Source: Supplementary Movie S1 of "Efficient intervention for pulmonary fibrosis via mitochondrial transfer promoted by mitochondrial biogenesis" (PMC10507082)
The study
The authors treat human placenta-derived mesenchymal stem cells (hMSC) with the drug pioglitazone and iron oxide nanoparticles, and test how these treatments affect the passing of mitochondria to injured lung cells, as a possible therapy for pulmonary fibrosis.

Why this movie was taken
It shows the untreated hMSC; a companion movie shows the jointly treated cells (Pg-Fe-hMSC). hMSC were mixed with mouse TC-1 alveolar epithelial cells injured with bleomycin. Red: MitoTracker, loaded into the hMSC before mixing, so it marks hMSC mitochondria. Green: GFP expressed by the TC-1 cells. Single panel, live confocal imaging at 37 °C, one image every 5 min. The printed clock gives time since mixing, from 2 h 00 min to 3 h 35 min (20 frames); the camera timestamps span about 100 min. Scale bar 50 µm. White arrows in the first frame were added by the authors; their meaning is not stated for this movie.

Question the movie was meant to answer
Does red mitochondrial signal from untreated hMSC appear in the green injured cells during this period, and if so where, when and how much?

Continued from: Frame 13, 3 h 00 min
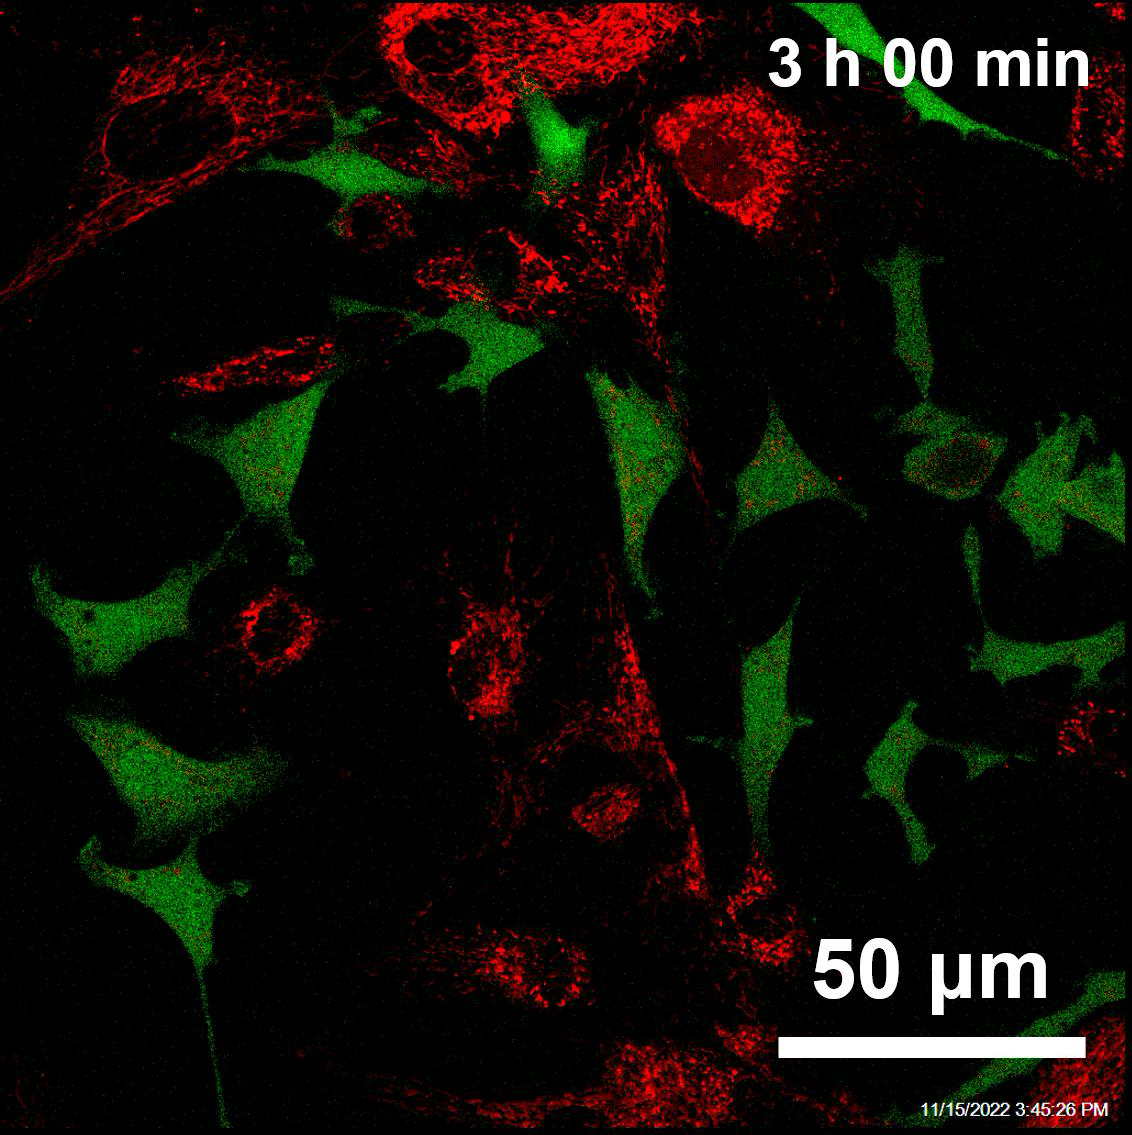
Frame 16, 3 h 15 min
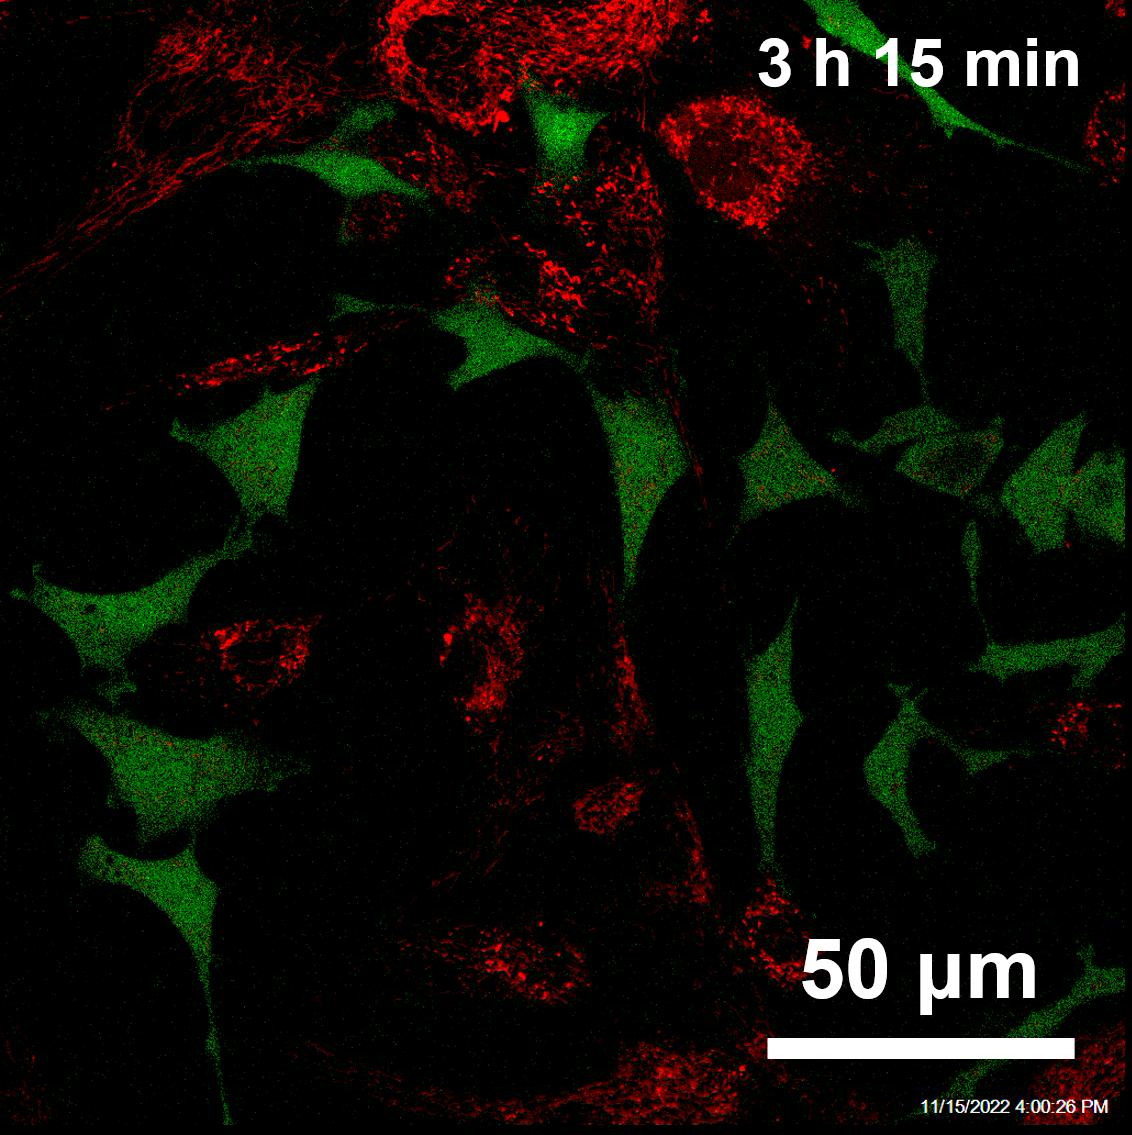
The cells keep breaking and remaking contacts, and no TC-1 cell visibly keeps hMSC mitochondria. The TC-1 cell right of centre loses its side spikes, mostly by 3 h 10 min. Its gap from the dense part of the hMSC ring widens to about 4–5 µm at 3 h 05 min, bridged only by a few puncta and a dim GFP edge, then narrows to under 2 µm as it lengthens its lower end by about 4 µm. It has probably shifted actin assembly and adhesion to one end. The network stays around the hMSC nucleus, supporting overlap rather than uptake.

Two other borders carry the most mixed signal. hMSC mitochondria lie among the crescent-shaped cell's GFP-dim upper lobe throughout, and puncta remain over the dim end of the previously arrowed bright cell. At neither place does MitoTracker spread into the GFP-rich body, so depth overlap remains the simpler reading.

The stellate cell withdraws its lower foot as the hMSC below spreads again. The long central TC-1 cell's tail stays clear of the hMSC files below. The crescent-shaped cell draws in its lower lobe and reaches toward this TC-1 neighbour, so some probing is between injured cells. The bright punctum stays at the triangular cell's corner. Specks elsewhere do not accumulate, although overall dimming prevents reading this as loss.

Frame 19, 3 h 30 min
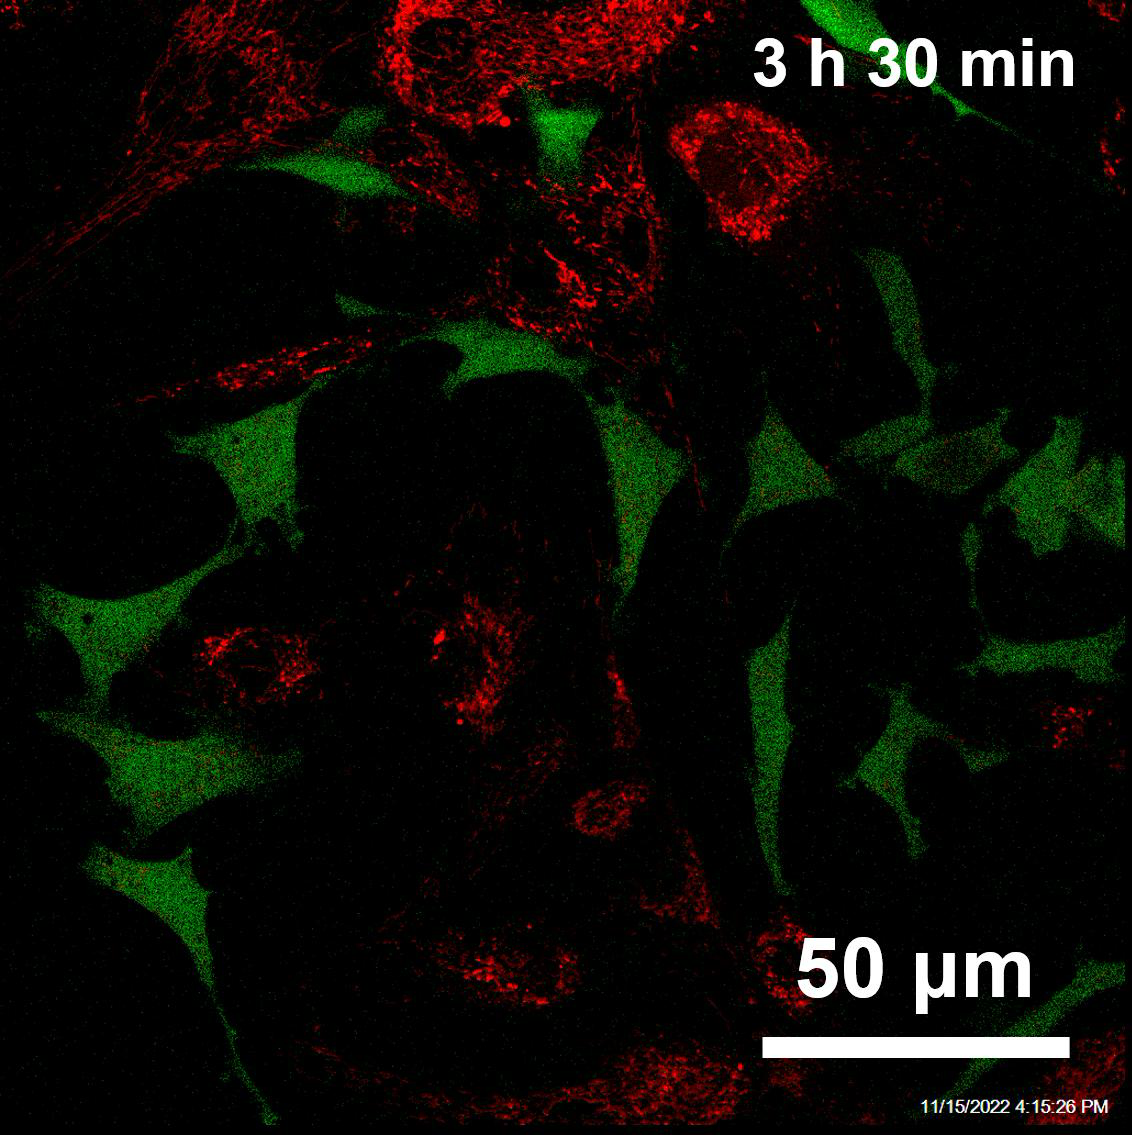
The TC-1 cell right of centre makes its closest contact with the ring-shaped hMSC below, then lets go without visibly taking mitochondria. By 3 h 20 min it extends a thin, GFP-poor sheet along the hMSC's mitochondrial network and holds it to 3 h 25 min. By 3 h 30 min the end is blunt and a small gap separates the cells. The mitochondria remain around the hMSC nucleus, so contact lasting minutes was not sufficient here.

The mixed signal above the crescent-shaped cell now reverses as well. The small hMSC draws in its left side and its mitochondria regroup around the nucleus, while the TC-1 cell beneath loses its upper lobe and spreads along this border. By 3 h 25 min almost no MitoTracker is left over the TC-1 cell, so what lay in the lobe probably belonged to the hMSC. Both cells probably remodel actin and adhesions together. This TC-1 cell also joins the long central TC-1 cell through a GFP-filled arm.

Puncta still overlap the dim end of the bright TC-1 cell, but none enters its GFP-rich body. The punctum at the triangular cell's corner moves with that cell's edge, as if attached. The left-hand stellate cell regrows lower feet by 3 h 25 min. Faint TC-1 specks flicker with overall brightness, with no sustained gain over the 2 h baseline.

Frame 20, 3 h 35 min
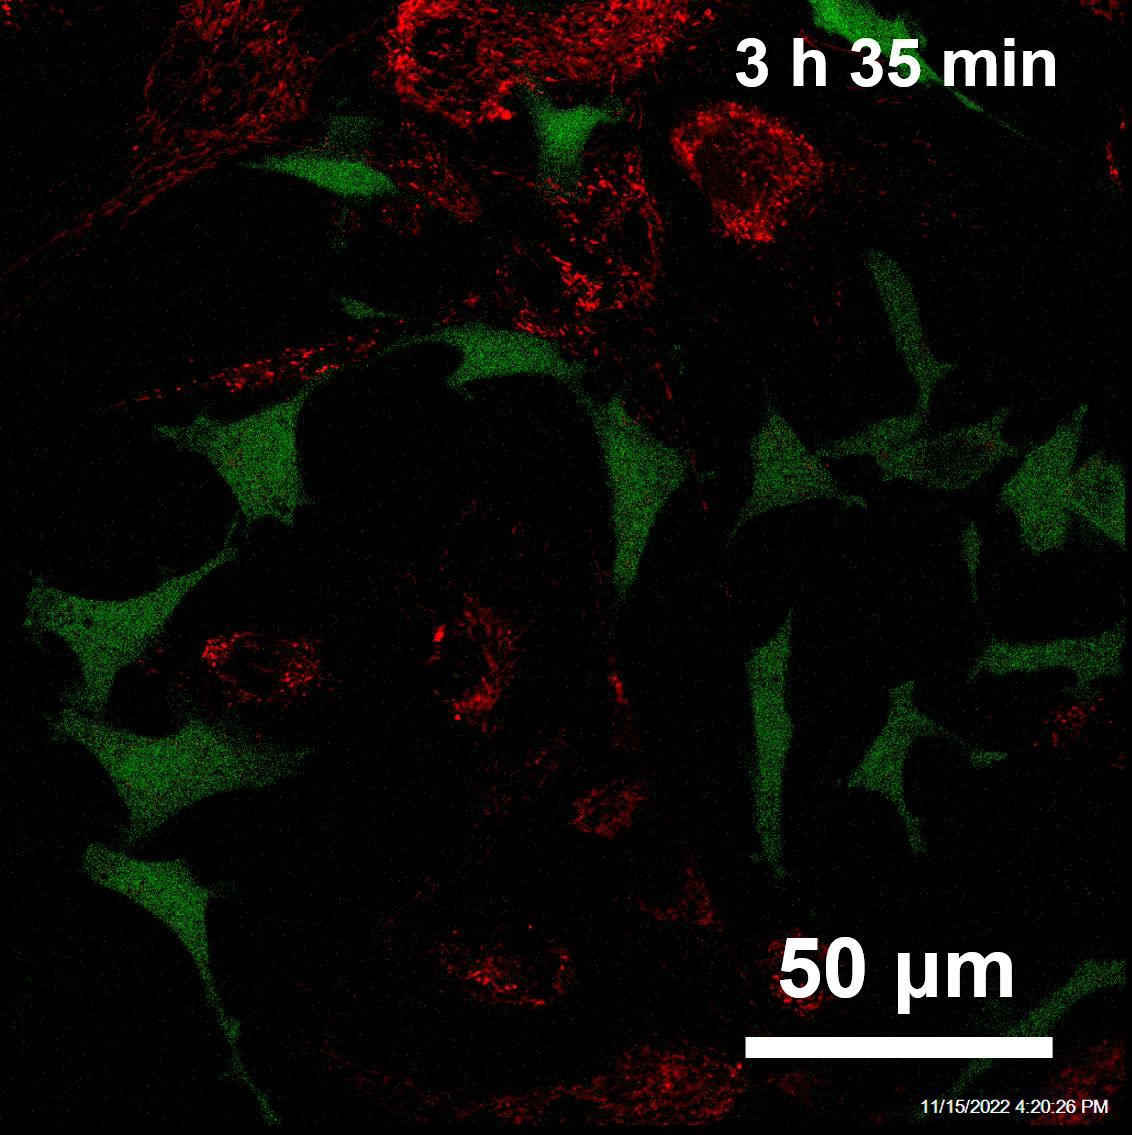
The TC-1 cell right of centre completes its separation from the ring-shaped hMSC. Its lower end retracts about another 3 µm, probably through actomyosin contraction after adhesions release, and widens the gap while the mitochondria stay around the hMSC nucleus. No MitoTracker strand bridges the two or follows the withdrawing tip.

Other injured cells keep probing. The left-hand stellate cell again pulls in its lower feet. The elongated TC-1 cell beside the rounded one extends its tip until it meets or nearly meets the triangular cell, which lengthens its lower right corner. At the right edge, another TC-1 cell lowers a GFP-filled foot to the hMSC beneath it, with no evident mitochondria inside. MitoTracker drops by about a fifth across all hMSC in this last frame, so fewer specks here do not mean clearance.

Across the 95 min of printed clock, no untreated hMSC makes a traceable delivery, and the faint specks in TC-1 cells never rise steadily above the 2 h baseline. Transfer before filming, outside this focal plane, between frames or below detection remains possible, so the movie supports little visible transfer rather than none. Whether treatment raises it needs the companion movie and counts from many cells.

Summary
In other co-cultures, stem cells can pass mitochondria to stressed neighbours through nanotubes, junctional contacts or vesicles. Here, MitoTracker-loaded hMSC and bleomycin-injured, GFP-expressing TC-1 cells stay motile and repeatedly make and break contact, probably through actin protrusion, adhesion turnover and contraction. At 2 h 00 min, hMSC mitochondria already flank several TC-1 cells, and some of these contain faint specks. The left-hand stellate cell reaches the hMSC below by 2 h 20 min, then lets go by 2 h 30 min. The long central cell withdraws its upper process about 20 µm from near the arrowed tip by 2 h 30 min. The small hMSC above the crescent-shaped cell reaches its border by 2 h 45 min; its mitochondria overlap that cell's dim upper lobe from 2 h 55 to 3 h 20 min and leave by 3 h 25 min. The TC-1 cell right of centre overlaps hMSC mitochondria at 2 h 45 min, largely separates, touches again at 3 h 20–3 h 25 min and retracts by 3 h 35 min. hMSC mitochondria move chiefly with their own cells, and no stable load is left behind.

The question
Partly answered. MitoTracker signal appears in TC-1 cells, but sparsely and from the first frame, chiefly in the long central, triangular and rounded arrowed cells. Relative to the hMSC networks, it stays roughly level in the first two and fades in the rounded cell after 2 h 25 min. At the bright cell's tip, puncta overlap the dim end on and off from 2 h 20 min to the end but do not build up in the GFP-rich body; depth overlap could explain them, as the reversible overlap at the crescent-shaped cell illustrates. A bright punctum sits at or within about 1 µm of the triangular cell's edge from 2 h 40 min to the end, dimly in some frames, and moves with it; its donor and whether it is inside are unknown. Transfer looks small at most, but early, out-of-plane or between-frame events and late dimming prevent excluding it. Dye leakage is a real alternative: MitoTracker from astrocytes stained neighbouring neurons within minutes while genetically tagged mitochondria stayed behind (PMC13030966). In the companion movie, some TC-1 cells already hold dense MitoTracker clusters at its first frame, so a heavy load would be recognizable here. One field per condition cannot establish a treatment effect, and those cells were loaded before filming.

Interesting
First, TC-1 cells connect with each other: the left-hand stellate cell meets its lower-left neighbour by 2 h 45 min and they remain close or touching at 3 h 35 min, while the crescent-shaped cell reaches the central cell by 3 h 15 min and stays joined to it. Injured cells may be rebuilding epithelial contacts. Confidence is moderate for contact and low for junctions; image E-cadherin and compare uninjured cells.

Second, the small hMSC above the crescent-shaped cell moves roughly 25 µm by 2 h 45 min and continues toward the hMSC near the arrowed tip. Attraction to injured cells is possible, but so is random migration or attraction to other hMSC. The movement is clear, its cause is not; track many hMSC beside injured and healthy TC-1 cells.

Third, mitochondrial files in hMSC processes thin while perinuclear rings remain, especially by 3 h 35 min. This remains after allowing for the overall dimming, so uniform bleaching alone explains it poorly. Retrograde transport, depolarization, or processes leaving the focal plane remain possible. Confidence is low; use a genetically encoded mitochondrial marker, a potential dye and z-stacks.

